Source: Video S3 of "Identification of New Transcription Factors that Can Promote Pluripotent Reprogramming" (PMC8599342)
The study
The authors reprogram human urine cells from donors into induced pluripotent stem cells (iPSCs) using non-integrating episomal plasmids (OCT4, SOX2, KLF4, SV40LT and the miR-302-367 cluster), with or without one added transcription factor (TEAD2, TEAD4 or ZIC3). They then test the quality and differentiation potential of the resulting lines.

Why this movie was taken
It is one of five matching movies, one each for H1 embryonic stem cells, control iPSCs, and iPSCs made with TEAD2, TEAD4 or ZIC3. This one shows the TEAD2 line at day 15 of a cardiac differentiation protocol (Wnt pathway activator CHIR99021 at day 0, Wnt inhibitor IWP2 at day 3, maintenance medium from day 7). Cells are on a matrigel-coated dish. Single panel, transmitted light (looks like phase contrast; not stated), no fluorescent marker. Frame interval, playback speed and scale are not given. The file seems to be a screen recording: the last frame is a Windows desktop, not data.

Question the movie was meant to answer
What does the day-15 culture look like, and is there any movement in it; if so, where and with what timing?

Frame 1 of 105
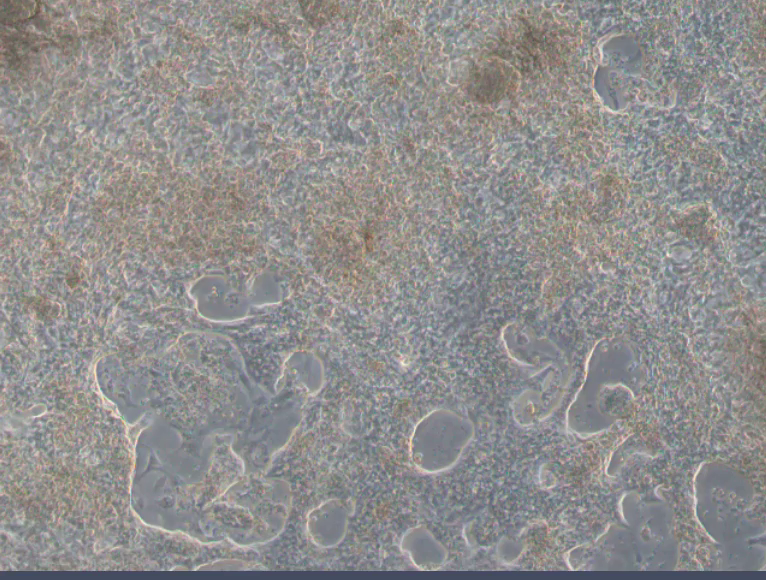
By day 15 the TEAD2-derived iPSCs have become a dense, continuous tissue rather than separate pluripotent colonies: cells pack the dish nearly edge to edge, pile into thicker, darker mounds in places, and leave rounded, smooth-edged gaps with few cells. The bright, taut-looking rims of these gaps suggest a cohesive sheet that has pulled back from the matrigel under its own tension, though patchy cell death or detachment could also have opened them.

In this protocol, CHIR99021 activates Wnt/β-catenin signalling and pushes pluripotent cells toward mesoderm; IWP2 then blocks Wnt ligand secretion, which favours cardiac progenitors. In other human iPSC lines, the resulting cardiomyocytes usually begin beating within about one to two weeks. Each beat starts with a spontaneous action potential, calcium enters and triggers more release from the sarcoplasmic reticulum, and sarcomeres shorten; gap junctions spread the signal so that neighbours contract together.

Phase texture alone cannot identify cardiomyocytes here, and stromal or other non-cardiac cells are probably mixed in. The functional test is whether the sheet shortens and relaxes repeatedly, in step across a region. One still frame cannot show that, so this is the reference state; the rims and strands around the large gap should reveal any pull most clearly.

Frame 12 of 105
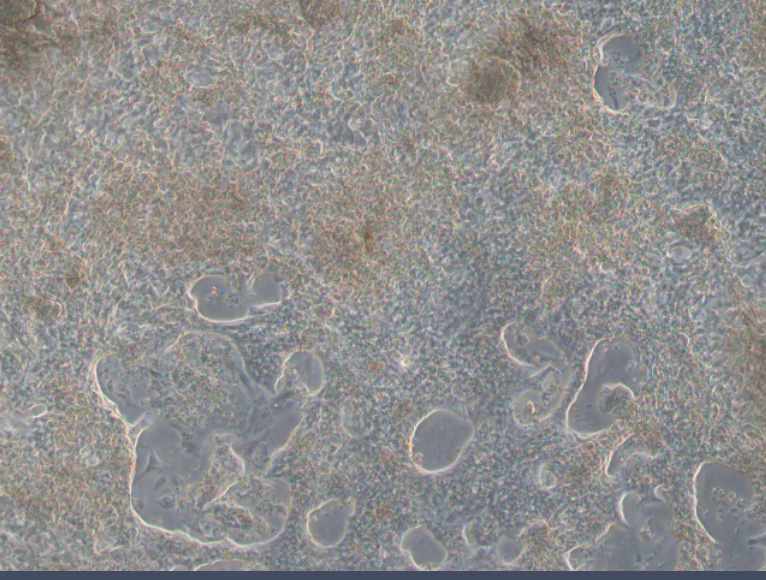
The sheet appears mechanically quiet over this stretch. The rims of the large gap, the round gap and the folded strands beside it hold their positions and curvature, and the dense tissue between them shows no coordinated shift beyond frame-to-frame flicker in its fine texture. The gaps neither widen nor close, so the tension suggested earlier, if present, is steady, balanced by adhesion to the matrigel and to neighbouring cells.

This does not yet count against cardiomyocytes. Spontaneously beating human iPSC-derived cardiomyocytes in other cultures spend much of each cycle relaxed, with calcium pumped back into the sarcoplasmic reticulum while the membrane slowly drifts toward its next action potential. These frames could fall within such a pause, but they fit equally well with a non-beating region or with shortening too small to see here. Without a known frame interval, the length of the quiet period cannot be converted into a rate.

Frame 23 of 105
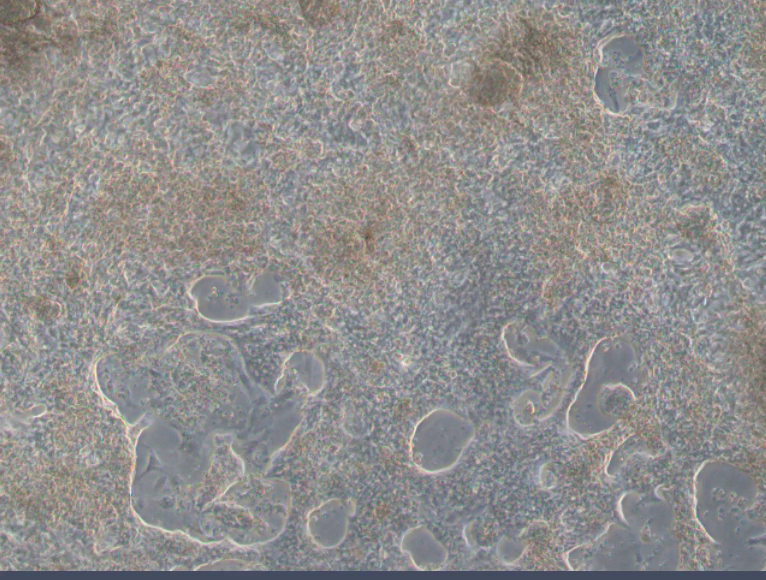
A contraction sets off across the sheet at the end of this interval. The tissue is still until about frame 20; at frame 21 the cells along the edge of the field beyond the folded strands, on the side away from the large gap, begin to move, and by frame 22 the tissue around the mound and the small gap follows. By frame 23 the front has crossed more than half of the sheet, and the mound and its neighbours are pulled toward the side where movement began. The strip beside the large gap has not moved, and the cell patches inside that gap are also still, so this is not a shift of the whole dish.

An abrupt pull that passes from region to region fits cardiomyocytes exciting one another through gap junctions, each then raising its calcium and shortening its sarcomeres, with cells ahead of the front dragged passively toward those already contracting. In other human iPSC-cardiomyocyte sheets, spontaneous excitation also starts in one region and sweeps across in one direction [PMC7511828]. Purely mechanical tugging could carry some of the motion, and slow migration would not start so suddenly. Relaxation to the starting position, then repetition, would establish beating; the large gap's rims should show whether the front gets that far.

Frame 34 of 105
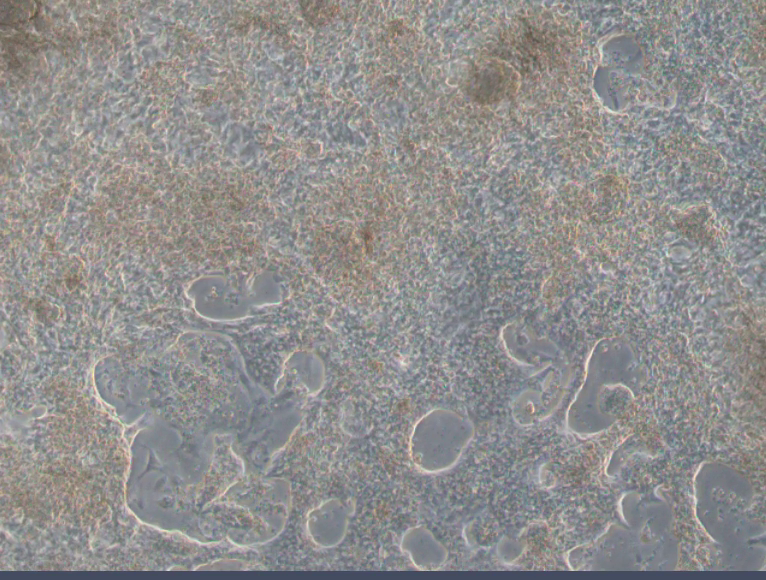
The contraction reaches the tissue beside the two-lobed gap at about frame 24 and the strip beside the large gap at about frame 25, completing its passage across the field in roughly four frames. The strip then shortens: the large gap's outer rim is hauled away from the opening into the dense tissue, while the bright fold across the strip moves much less and the cell patches inside the gap stay fixed. The pull is therefore within the sheet and is strongest in this region; the round gap shifts only slightly.

The whole picture stands almost still from frame 27 to 31 and then jumps, which points to a stalled recording rather than to cells holding tension. After the jump the rim is at its farthest, while the small gap and mound are already going back. By frame 34 those two are nearly home and the rim has only started to return, so release also comes first on the side that contracted first.

The likely force is sarcomere shortening after a calcium rise, with coupled cells activated in turn. The start of a return already weakens steady retraction by non-muscle actomyosin, but recovery is incomplete and rhythm is unproven.

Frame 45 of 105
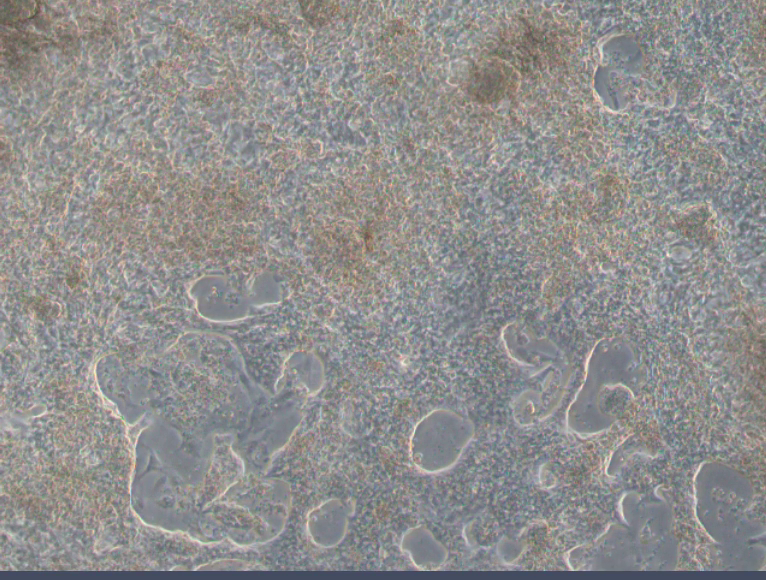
The sheet beside the large gap relaxes, completing one shorten-and-release cycle. The gap's outer rim moves back toward the opening, mostly by about frame 37, and then creeps the last small distance home. The fold across the strip returns from its smaller shift, so the strip widens again, and the two-lobed gap's rim recovers ahead of the large gap's. The cell patches inside the large gap do not move, which again argues against stage drift. The mound and small gap, already nearly home, settle within the first few frames, so the region that contracted first also comes to rest first.

This recovery weakens the case for steady non-muscle retraction and strengthens that for cardiomyocytes. Their calcium is probably being pumped back into the sarcoplasmic reticulum and extruded across the membrane; cross-bridges then detach, and the stretched matrix and neighbouring cells recoil the edge. A fast phase followed by a slow one is also seen in relaxing iPSC-cardiomyocyte sheets elsewhere [PMC7511828]. The later stillness would be the resting phase between beats. One cycle shows reversible contraction, but a repeat is needed for rhythm.

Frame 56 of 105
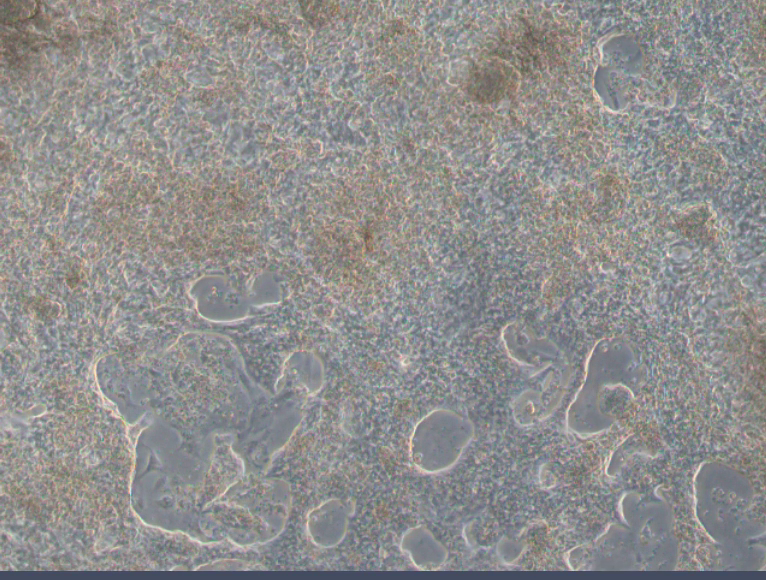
The sheet stays relaxed throughout this interval. The large gap's outer rim, which moved during the earlier contraction, holds its recovered position, and the strip of tissue beside it keeps its width. The round gap, the folded strands and the mound also stay put apart from texture flicker. With no renewed creep of the rim, slow non-muscle retraction becomes a weaker explanation for the earlier pull.

If these are cardiomyocytes, they are probably in diastole: cytosolic calcium is low, few cross-bridges are attached, and pacemaker-like cells are drifting toward threshold. Nothing here shows that electrical state directly.

The pause also bears on rhythm. The movement that began at frame 21 and the pull of the large gap's rim by frame 34 were early and late parts of one wave, so only one beat has been seen. About 35 frames have passed since it began without another, which sets a lower limit on the beat interval if the sheet is beating. A repeat has still not been seen.

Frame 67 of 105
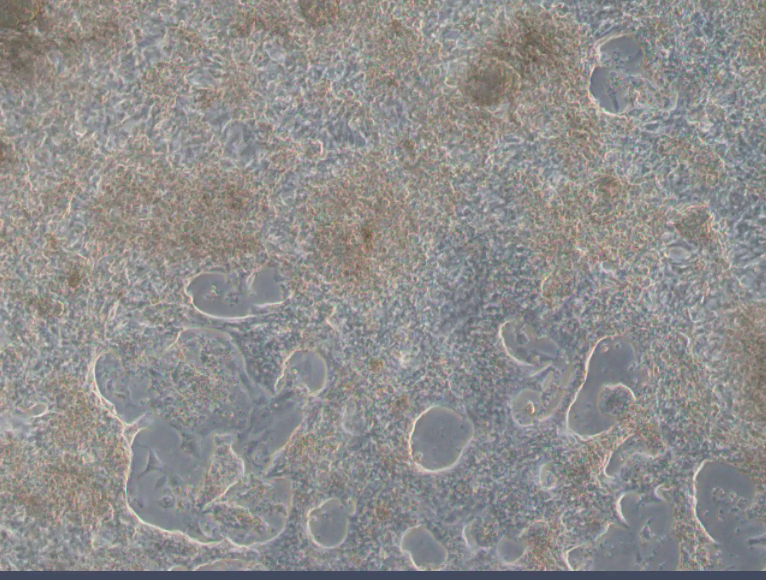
The sheet contracts again, giving the repeat that was missing, and the contraction crosses it in the same order as before. Movement starts at frame 61 along the edge of the field beyond the folded strands, reaches the small gap and mound at about 62, the two-lobed gap at 64 and the large gap's rim at 65. As the front approaches, the mound is first pulled toward the starting side and then back the other way as tissue on its other side shortens. By frame 67 the large gap's outer rim is well into the dense tissue, while the fold across the strip and the round gap move far less and the cell patches inside the large gap stay fixed, so cells are pulling within the sheet rather than the dish drifting.

The same path twice makes beating cardiomyocytes the best explanation. Probably a pacemaking group at or beyond that edge fires, and the action potential passes through gap junctions from cell to cell, each answering with calcium release and sarcomere shortening. Separate pacemakers firing in fixed order are less likely but not excluded.

Each region starts this contraction about 40 frames after it started the first. The crossing takes about four frames, or a tenth of that interval. One interval cannot establish regularity.

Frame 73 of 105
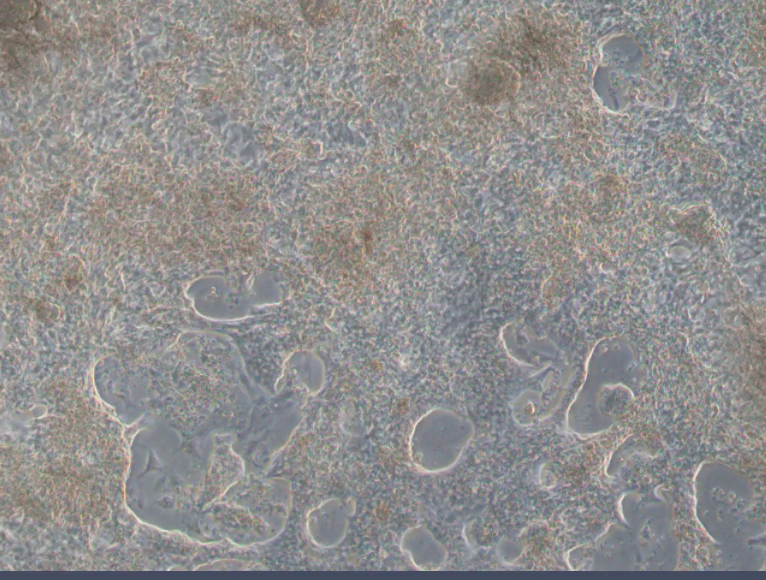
The contraction peaks beside the large gap while the tissue that contracted first is already letting go. The large gap's outer rim moves on until about frame 69, stays near its farthest point to about frame 72, and has barely begun to return at frame 73. The two-lobed gap's rim peaks at about frame 70 and is roughly half-way back. The small gap peaked near frame 68 and, like the mound and the tissue beyond the folded strands, has lost most of its displacement. The cell patches inside the large gap do not move.

Release thus travels in the same direction as onset, as expected if each group of cardiomyocytes runs through a similar cycle after being activated in turn. The brief hold beside the large gap probably reflects calcium staying high during the action-potential plateau; in other iPSC-derived cardiomyocytes calcium signals are slower than in adult cells [PMC5808345]. Passive recoil contributes too, since a region can be dragged by a neighbour that is still shortening. In another iPSC-cardiomyocyte sheet beating spontaneously, relaxation instead began at the centre of the sheet [PMC7511828], so this order is not a general rule.

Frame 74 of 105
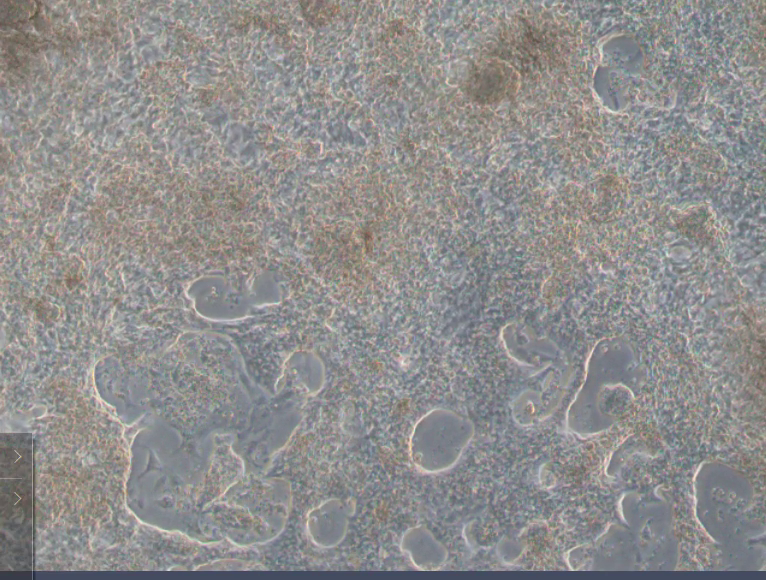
The sheet continues to relax over this single frame step. The large gap's outer rim moves slightly back toward the opening, by roughly a tenth of its full excursion, and the two-lobed gap's rim gives up more of what remained of its pull, while the fold across the strip and the cell patches inside the large gap hold still. The cardiomyocytes beside the large gap are therefore probably past peak tension, with cytosolic calcium beginning to fall and cross-bridges starting to detach. The small gap beside the mound is already close to rest, so the strip beside the large gap is among the last tissue still clearly shortened.

The dark panel now covering part of the strip near the fold is the recording computer's menu, so the darkening there is not a change in the tissue. It also suggests that the recording is being stopped. If so, the release of this second contraction may not be captured to its end, and disappearance in later frames should not be read as loss of beating. The evidence so far is two abrupt contractions with one complete relaxation between them, which supports spontaneous beating but leaves its regularity unmeasured.

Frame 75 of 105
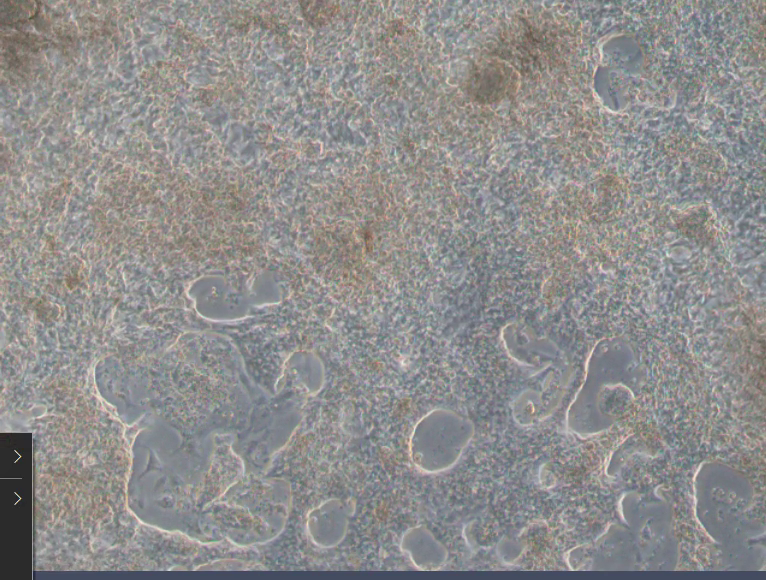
The sheet beside the large gap is clearly relaxing from its second contraction. In this one step the gap's outer rim travels toward the opening by about a fifth of its full excursion, faster than in the step before, so that a little over half of the pull remains. The two-lobed gap's rim also keeps returning, and the small gap beside the mound is almost home. The cell patches inside the large gap hold still, so the motion belongs to the sheet and not to the dish.

In these probable cardiomyocytes calcium is falling as it is pumped back into the sarcoplasmic reticulum and out of the cell, cross-bridges are detaching, and the stretched matrix and neighbouring cells are drawing the edge back. The speeding-up after a slow start is what release from a held contraction would look like, as the active force drops away and elastic recoil takes over. The menu is now opaque and hides part of the strip, so the rim still in view is the better guide.

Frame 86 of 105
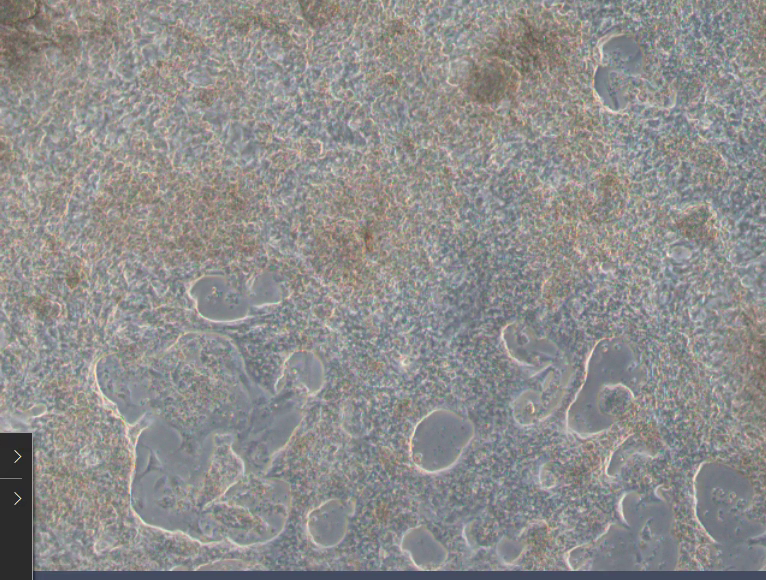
The sheet beside the large gap finishes relaxing from its second contraction, so two full shorten-and-release cycles are now visible. The gap's outer rim moves back toward the opening, mostly by about frame 78, then creeps the last small distance and holds. The adjoining strip and the two-lobed gap's rim recover with it, and the fold gives up its smaller shift, while cell patches inside the large gap stay fixed, which again argues against stage drift. The mound and small gap had almost reached rest before this interval began.

In these probable cardiomyocytes, falling calcium would let cross-bridges detach while stretched matrix and neighbours recoil. The large gap's rim spends about nine frames beyond half of its full displacement, and so does the small gap, so the later release beside the large gap mainly follows from its later start rather than from a longer contraction.

The second cycle repeats the first in order and course: abrupt pull, fairly quick release, then rest, with release again coming about 40 frames after its counterpart. That is expected for spontaneous beating, and slow non-muscle retraction now fits poorly. With one interval between beats, regularity remains unknown.

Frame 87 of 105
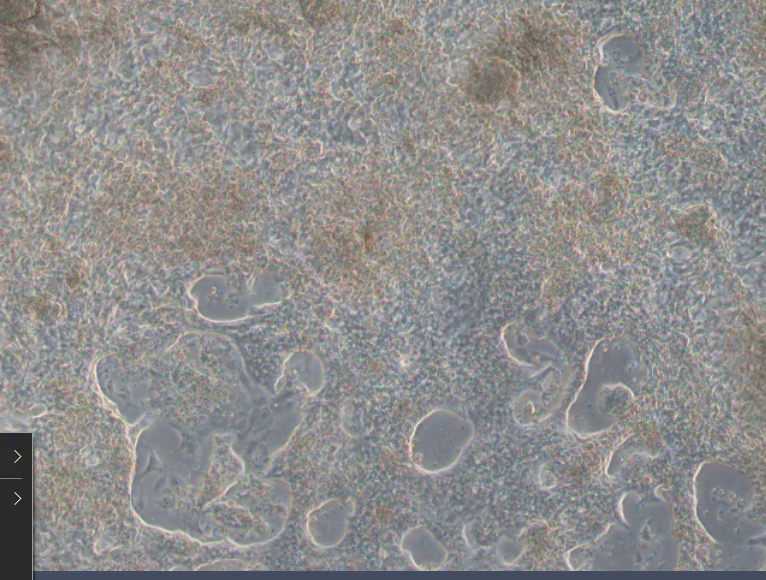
The sheet stays relaxed across this single frame step. The large gap's outer rim, the adjoining strip and the two-lobed gap keep the positions they reached after the second release, with only texture flicker, so neither further recoil nor a new pull is visible. Recoil therefore seems essentially complete: the probable cardiomyocytes are likely at rest, with low cytosolic calcium and few force-bearing cross-bridges, while the matrix and neighbouring cells hold the edge in place. One step is too short to show how long this rest lasts.

The remaining frames offer a simple test of rhythm. The two contractions began about 40 frames apart, at frames 21 and 61, so if beating is regular, the next should begin near frame 101, provided the tissue is still on view. Stillness before then would be ordinary rest between beats, not evidence that beating has stopped.

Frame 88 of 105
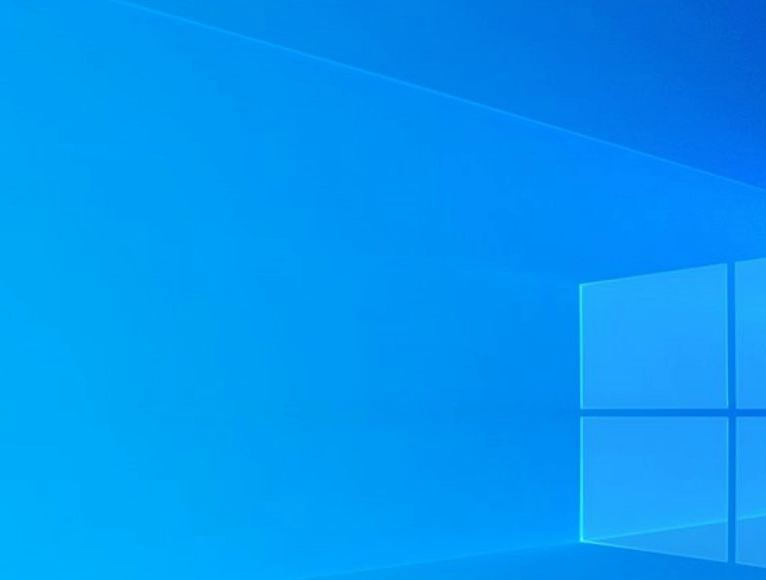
The culture is no longer on view: this frame shows the recording computer's desktop, so it says nothing about the cells. The sheet was last seen relaxed after its second contraction, and its disappearance is neither detachment nor loss of beating. The rhythm test I proposed for around frame 101 probably cannot be made, because the tissue left view well before a third contraction was due.

What stands is two abrupt, reversible contractions that crossed most of the sheet in the same order, about 40 frames apart, from the edge beyond the folded strands to the strip beside the large gap, with full relaxation and rest between them. That is best explained by spontaneously beating cardiomyocytes that are coupled across most of the visible part of this TEAD2-derived culture, with the mound's region joining early in each beat. The movie does not settle the beat rate, regularity, the pacemaker's position or the fraction of cells that are cardiomyocytes; these would need a longer, timed recording over a wider field, and calcium imaging or cardiac troponin staining would test cell identity.

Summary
Fifteen days after Wnt activation, the TEAD2 iPSCs form a dense, cohesive sheet with rounded, sparsely populated gaps. The sheet alternates between rest and abrupt shortening that sweeps across it, most likely because coupled cardiomyocytes excite one another, release calcium and shorten their sarcomeres, then remove calcium and let stretched neighbours and matrix recoil.

The sheet was quiet until frame 20. At frame 21 cells along the edge beyond the folded strands moved; the small gap and mound followed at 22, the two-lobed gap at 24 and the large gap's rim at 25. The mound side was nearly home by frame 34 and the large gap's rim by about 37. After rest, the second contraction began at frame 61, took the same path, peaked beside the large gap at 69 to 72 and was mostly released by 78. The desktop replaced the culture at frame 88.

Matched phases of the two beats are 40 frames apart almost everywhere, at onset and at release. The stillness at frames 27 to 31 is probably a stall in the recording.

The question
Largely answered. The culture is a nearly confluent, uneven sheet with thick mounds and gaps, and most of it moves: two complete, reversible contractions are clear. The pull shows most plainly at the large gap's outer rim, but the mound, the small gap and the two-lobed gap all take part. The round gap and several lower gaps move little and cell patches inside the large gap not at all, which argues against stage drift. The sheet is displaced somewhere for about 16 of every 40 frames.

Beating cardiomyocytes are the best explanation, but no marker confirms them. One interval cannot establish regularity, and without a frame interval it gives no rate. The four companion movies also show repeated contraction, about every 14 to 15 frames in H1, 11 to 12 in control iPSCs, 59 in TEAD4 (one interval) and 8 in ZIC3. Recording speeds are not stated, and each line is seen in one field, so these differences cannot be assigned to TEAD2 or any other factor.

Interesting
First, each beat crosses the field in one direction within about four frames, a tenth of the cycle, and release follows in broadly the same order. A pacemaking group at or beyond the starting edge, with conduction through gap junctions, is the likely cause; separate pacemakers in fixed order, or mechanical tugging, could contribute. I am confident of the order, less so of its cause. In other iPSC-cardiomyocyte sheets, contraction need not follow the electrical order exactly [PMC7511828], so voltage or calcium mapping, with and without gap-junction block, is needed.

Second, the sheet does not shorten evenly. At the peak, the strip beside the large gap and bands of the thicker tissue shrink while tissue around the small gap and next to the folded strands is stretched. The stretched parts may be weaker or later-contracting cardiomyocytes, or non-cardiac cells pulled passively. Confidence in the pattern is moderate; troponin staining of the same field after filming would separate these.

Third, the gaps' smooth, taut rims persist while the sheet beats. Contractile tension may hold them open, or cell death may have created them earlier. I am fairly sure the rims bear load, unsure of the gaps' origin. Imaging from day 7, traction measurements, and a myosin inhibitor such as blebbistatin would help.

